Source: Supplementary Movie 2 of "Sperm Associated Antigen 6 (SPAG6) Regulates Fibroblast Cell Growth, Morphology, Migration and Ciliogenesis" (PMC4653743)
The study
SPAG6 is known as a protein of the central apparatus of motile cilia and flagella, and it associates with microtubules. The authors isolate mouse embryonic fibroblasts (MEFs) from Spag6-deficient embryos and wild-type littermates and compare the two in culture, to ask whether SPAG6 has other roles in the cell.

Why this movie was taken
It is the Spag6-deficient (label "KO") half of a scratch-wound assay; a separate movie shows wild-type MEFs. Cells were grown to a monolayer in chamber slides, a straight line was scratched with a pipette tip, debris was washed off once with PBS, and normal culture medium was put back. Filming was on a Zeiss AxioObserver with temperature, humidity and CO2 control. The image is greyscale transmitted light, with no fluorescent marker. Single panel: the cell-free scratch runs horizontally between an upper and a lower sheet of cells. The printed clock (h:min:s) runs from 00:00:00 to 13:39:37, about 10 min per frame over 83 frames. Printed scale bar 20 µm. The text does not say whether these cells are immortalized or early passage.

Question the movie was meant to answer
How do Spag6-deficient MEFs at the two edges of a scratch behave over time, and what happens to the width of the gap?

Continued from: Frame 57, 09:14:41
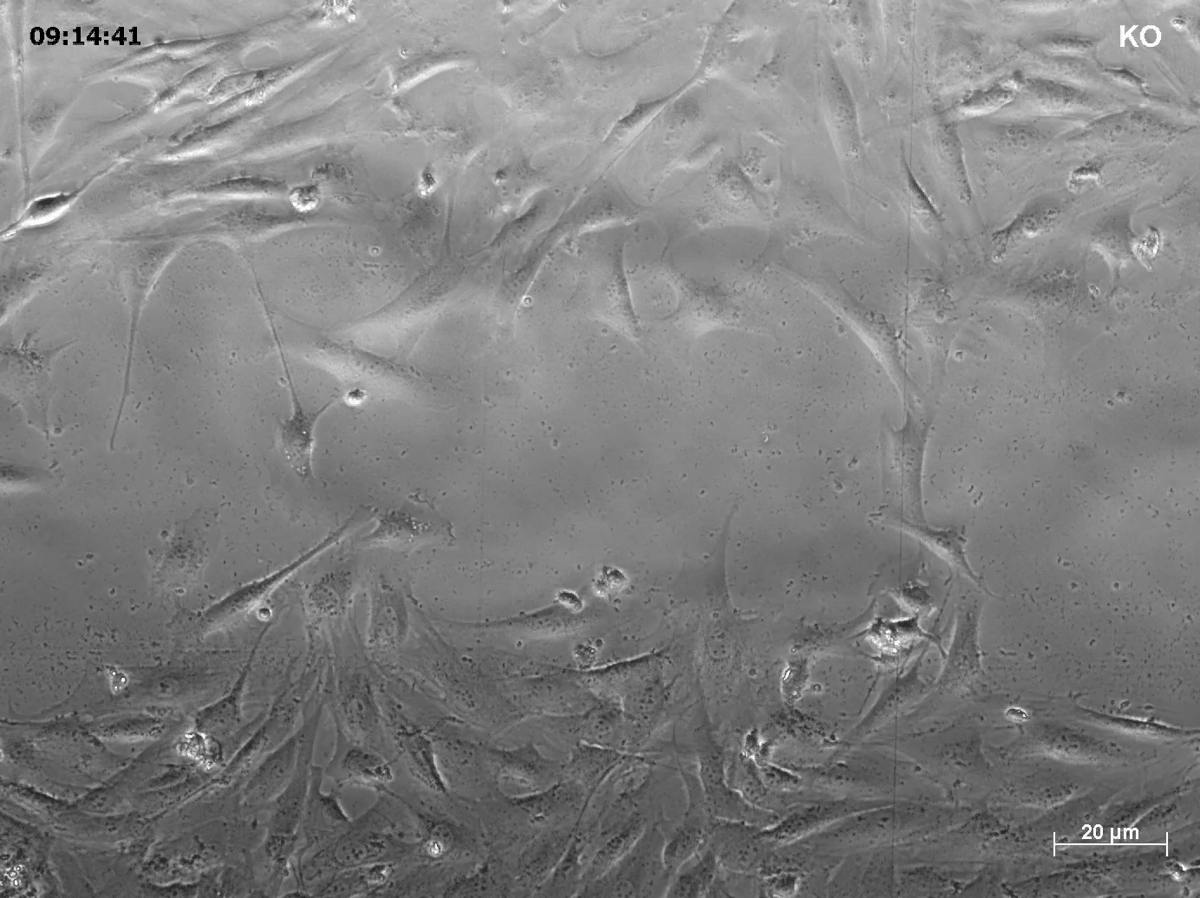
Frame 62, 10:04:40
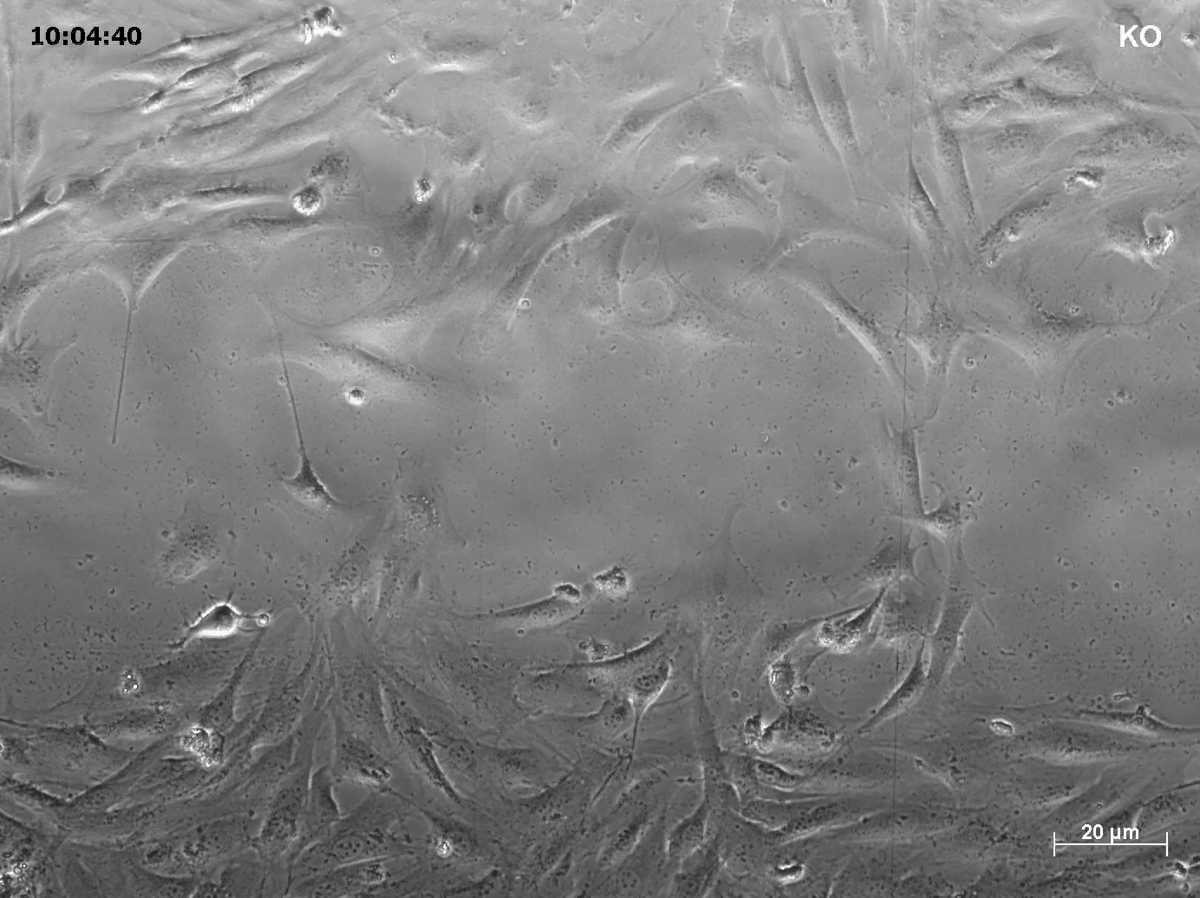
A second crossing is now close: the upper leader that once kept its rear anchored carries its body about 7 µm toward the lower stream behind a small fan. Its tail thins and parts from the upper margin by about 09:54, and the tail's faint end recedes by several micrometres. Most of the tail nevertheless stays stretched along the substrate, so rear release has begun but is not complete. At the stream's tip, the knockout cell gives up its sideways ruffle and flattens as followers move up, leaving roughly 10 µm between the two sides.

The spindle cell beside the stream holds its long process past 09:44, then within 20 minutes becomes a bright teardrop, by contraction or mitotic entry. The far upper cell did enter mitosis: it is two bodies by 09:34, then re-spreads.

At the first bridge, the lower spindle cell withdraws its long tapered rear in the last 10 minutes and gathers its body against the upper leader, while the cell behind elongates up to it. Of the recently divided pair nearby, one daughter lies elongated beside the granular cell, while the flat one keeps reaching into the gap. The central wound stays open.

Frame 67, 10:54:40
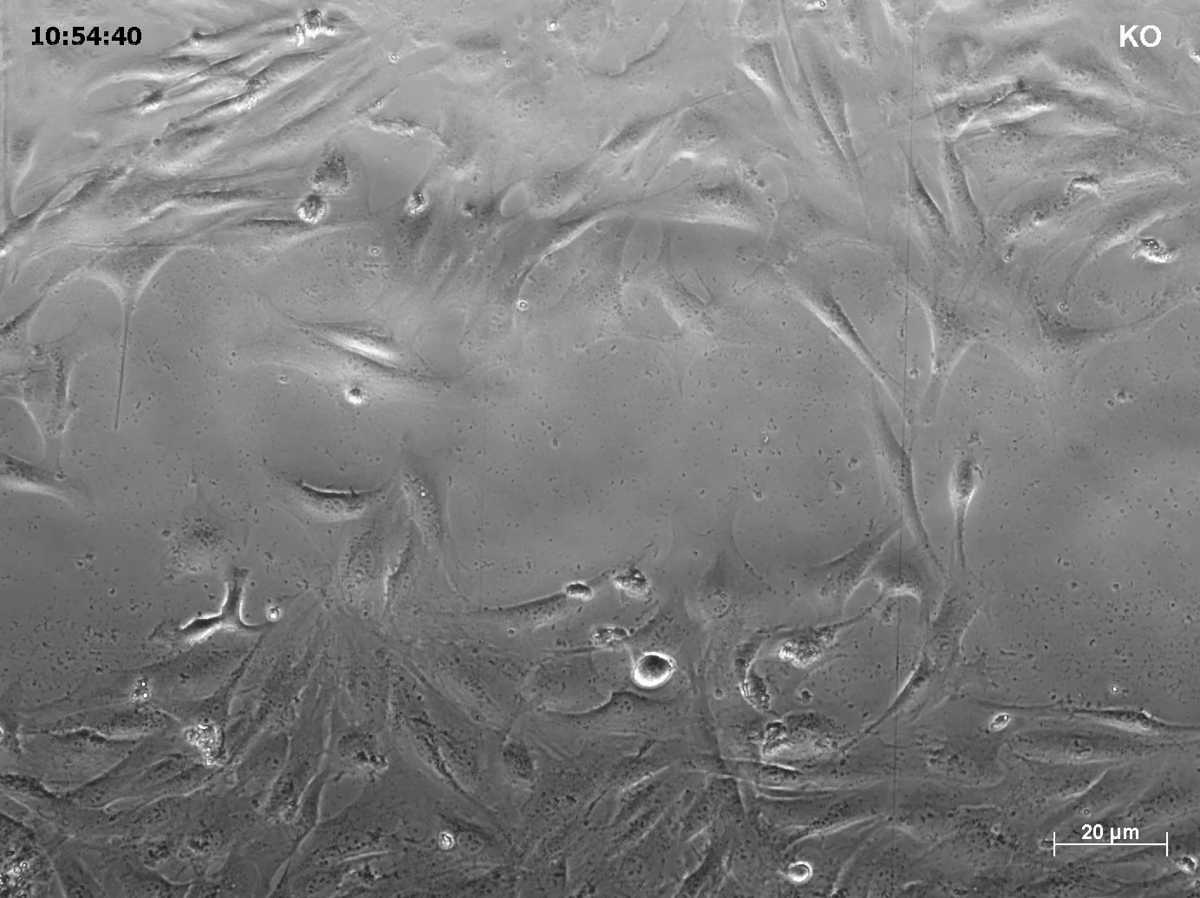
Two knockout cells that met across the wound now slide past each other. The upper leader stretches alongside the lower spindle cell and pushes its tip several micrometres toward the lower sheet. The lower cell rounds its fork into a spindle and shifts about 6 µm the other way. The earlier contact therefore neither locked them together nor stopped them, which argues for weak adhesion or overlap and against lasting contact inhibition.

The other crossing cell loses its long tail between 10:14 and 10:24. It then shortens into a crescent lying along the wound, its thin end touching or overlapping the lower stream's tip. Rear release has freed it from the upper sheet, so it is a transferred cell, not a bridge.

The bright teardrop was entering mitosis: it is round by 10:14, two bodies by 10:34, and its daughters are re-spreading with branched processes. A branched lower cell retracts by 10:34 and is round by 10:44, probably entering mitosis. The central gap stays open.

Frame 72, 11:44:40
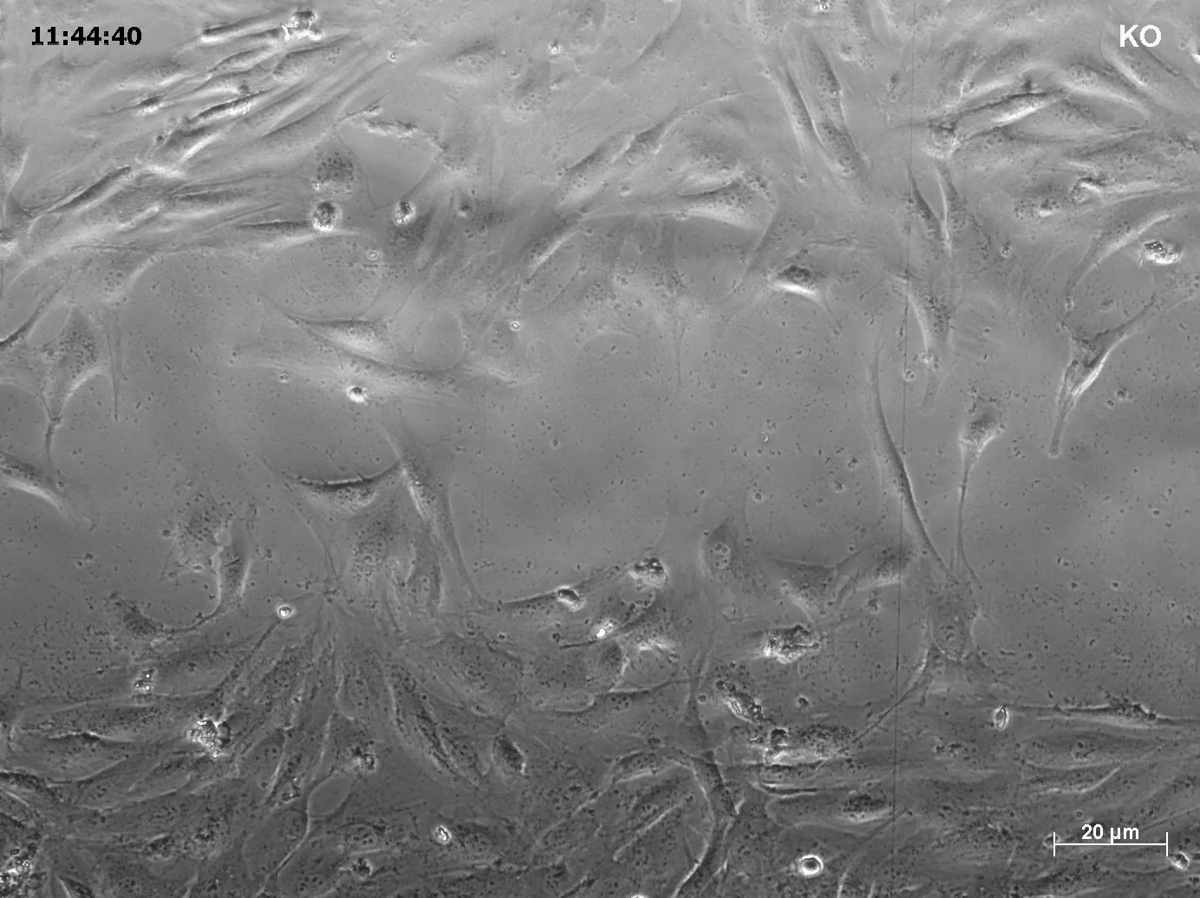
A chain of knockout cells spanning the wound breaks in the last 10 minutes. The upper cell behind the crossing leader stays stretched against its rear past 11:34, then recoils: its tip withdraws almost 20 µm by the printed bar and its body collapses into a compact, refractile form near the margin. Sudden loss of adhesion under myosin tension probably explains this, though mitotic entry is possible. The leader keeps its spindle shape and is no longer visibly tied to the upper sheet. The lower cell that slid past it moves its body about 10 µm toward the upper sheet, stretching a thin tail behind.

Farther along, a flat upper-edge cell narrows into a contracted spindle pointing into the gap.

The rounded lower cell was mitotic: it is two bodies by 11:04 and largely re-spread by 11:24. The earlier branched daughters move apart, still apparently linked by a thin process. Between the lower stream and the flattening upper cells, only a few micrometres separate the closest edges, but the central gap persists.

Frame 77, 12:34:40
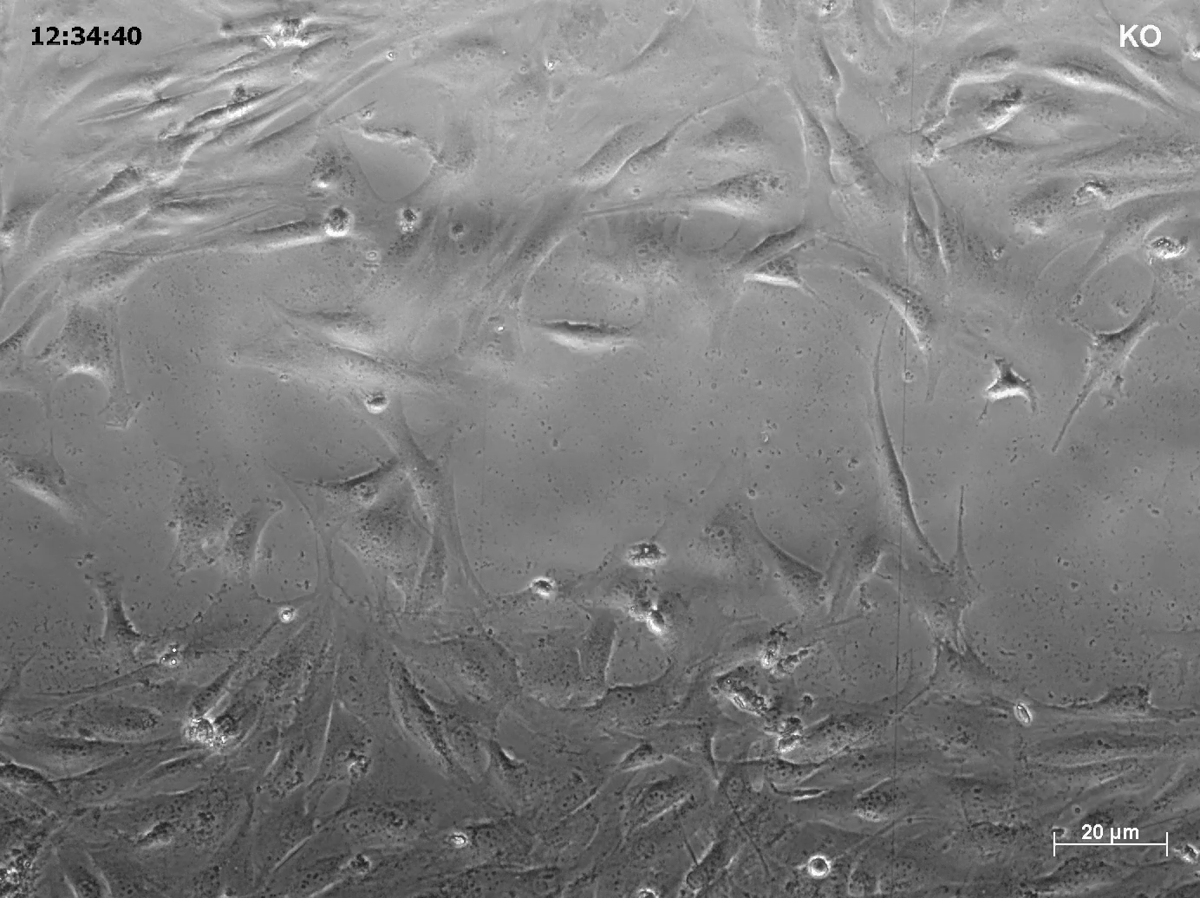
Rear release now completes one knockout cell's transfer across the wound. The lower cell heading for the upper sheet stays tethered past 11:54, then frees its tail by 12:04. Its body shortens and shifts about 8 µm, becoming a compact three-cornered cell. A thin spike remains on the cell below, either a torn piece of tail or that cell's own process. Without the tether the transferred cell shows no clear front.

The recoiled upper cell stays angular and does not round, so contraction now fits better than mitotic entry. The narrowed spindle farther along likewise re-spreads into a branched shape without advancing. A flat upper-edge cell instead draws into a refractile spindle lying along the wound after 12:14, by contraction or mitotic entry.

Above the lower stream, its tip cell gains about 4 µm and now touches or overlaps the flat upper cells, making a local bridge. The branched daughters lose their visible link, consistent with late abscission. The central gap stays open.

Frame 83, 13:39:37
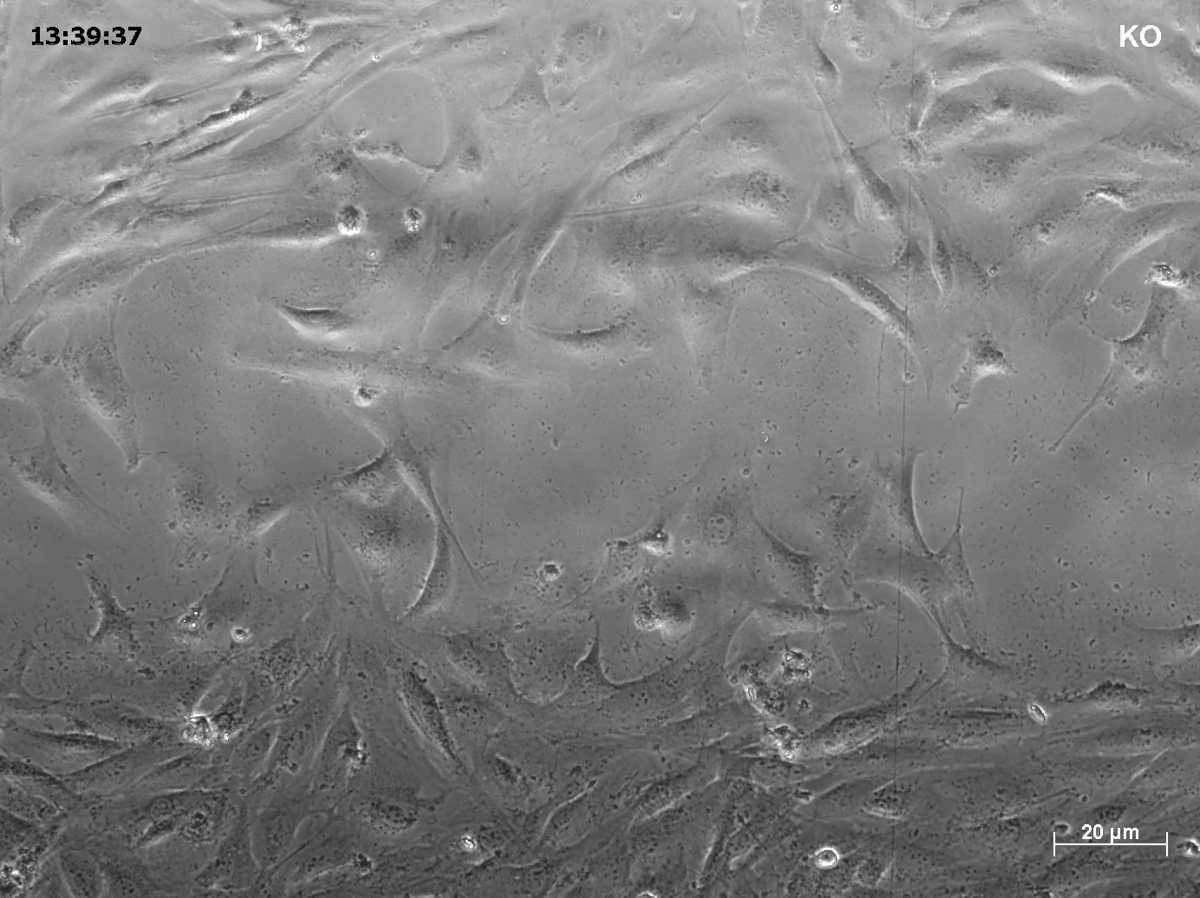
The wound ends only partly closed: these knockout fibroblasts crawl and cross singly, and their frequent turns and held tails probably limit advance as a front. The crossing leader completes its transfer to the lower sheet: its long tail stays stretched toward the upper sheet past 13:04, then is lost by the end as the upper end shortens by more than 20 µm by the printed bar. From 13:19 that end spreads a small ruffled lamella, so the former rear is now protruding, perhaps as polarity reverses after release. The compact transferred cell narrows into a crescent by 13:04, then flattens and sends out a blunt process in another direction, with little travel.

The refractile upper spindle thins without rounding, favouring contraction over mitotic entry. Farther along, two upper cells extend gap-facing processes.

The stream's bridge holds, and roughly a quarter to a third of the original wound area is still cell-free. SPAG6 loss permits migration and division. In the companion wild-type movie, a similarly wide gap is nearly filled by about 08:00 and closed by about 10:00, so this knockout field closes more slowly. The wild-type sheets start visibly denser, however, so cell supply could contribute as well as motility.

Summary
Fibroblasts close a scratch by extending actin-driven lamellae, pulling the body forward and releasing the rear; microtubules generally help maintain direction. These Spag6-deficient cells first re-spread after the scratch (by 00:25), then extended uneven lamellae (00:55) that gained little ground. Bodies began entering the gap singly from the upper edge by 02:25 and from the lower edge by 03:25, where followers later formed a loose stream. Divisions recurred from about 01:15; cells retracted, divided and usually re-spread within tens of minutes, and some daughters migrated into the wound. Progress was intermittent: cells turned along the wound, leaders stalled, and long tails held before release (07:34, 10:24, 12:04). Cells from opposite edges appeared to meet around 08:24, slid past each other by 10:54, and their chain broke by 11:44. One upper cell, a daughter of the leader that divided at 02:54, reached the lower stream, and two bridge cells crossed in opposite directions and became detached from their sheets of origin. A second bridge formed by 12:34 and persisted to the end.

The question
Spag6-deficient MEFs at both edges protrude, polarize, crawl and divide, but mostly as individuals or a loose stream with changing headings (03:24:43, 07:04:41, 09:14:41). The gap is about 90 µm wide at 00:00:00. Cell-free area is roughly 60% of the start at 06:00, half at 08:04:42, and a quarter to a third at 13:39:37, with one local bridge. In the companion wild-type movie a similar gap is about one-third open at 06:00, under a tenth at 08:00 and essentially closed by 10:00. This knockout field therefore closes more slowly, but the wild-type sheets start visibly denser, and one field per genotype cannot separate motility, cell supply and division or show how reproducible the difference is. Mitotic cells of only about 6 µm in both movies make absolute micrometre values doubtful, but relative narrowing is unaffected.

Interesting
1. Rear release often seems to limit movement: tails stay attached, then shorten by 10 µm or more (07:34, 10:24, 13:39). Slow adhesion turnover could explain this, since microtubules promote focal adhesion disassembly in other cells (PMC6435757). The observation is firm, the SPAG6 link speculative. Test by imaging paxillin and microtubules in wild-type, knockout and SPAG6-rescued cells.

2. Opposing cells meet and pass (08:34–10:54), although one turned sideways first. Contact inhibition may be weak or brief, or the cells may simply overlap. Confidence is low, from one clear encounter. Test by scoring many collisions on micropatterned lines in both genotypes, with labelled membranes and cadherins.

3. Mitosis interrupts leaders but also supplies migrants. The gap-side daughter of the 01:15 division was carrying its body into the wound within about an hour. Another leader collapsed at 02:25 and divided; one daughter reached the lower stream by 10:24, while its sister stayed near the upper edge. Division may reset polarity; SPAG6 loss disrupts centrosome polarization in T cells (PMC4864328), but centrosomes are not visible here. The sequences are clear; their effect on closure is uncertain. Test by blocking cell-cycle entry and tracking centrosomes and daughter headings in both genotypes.

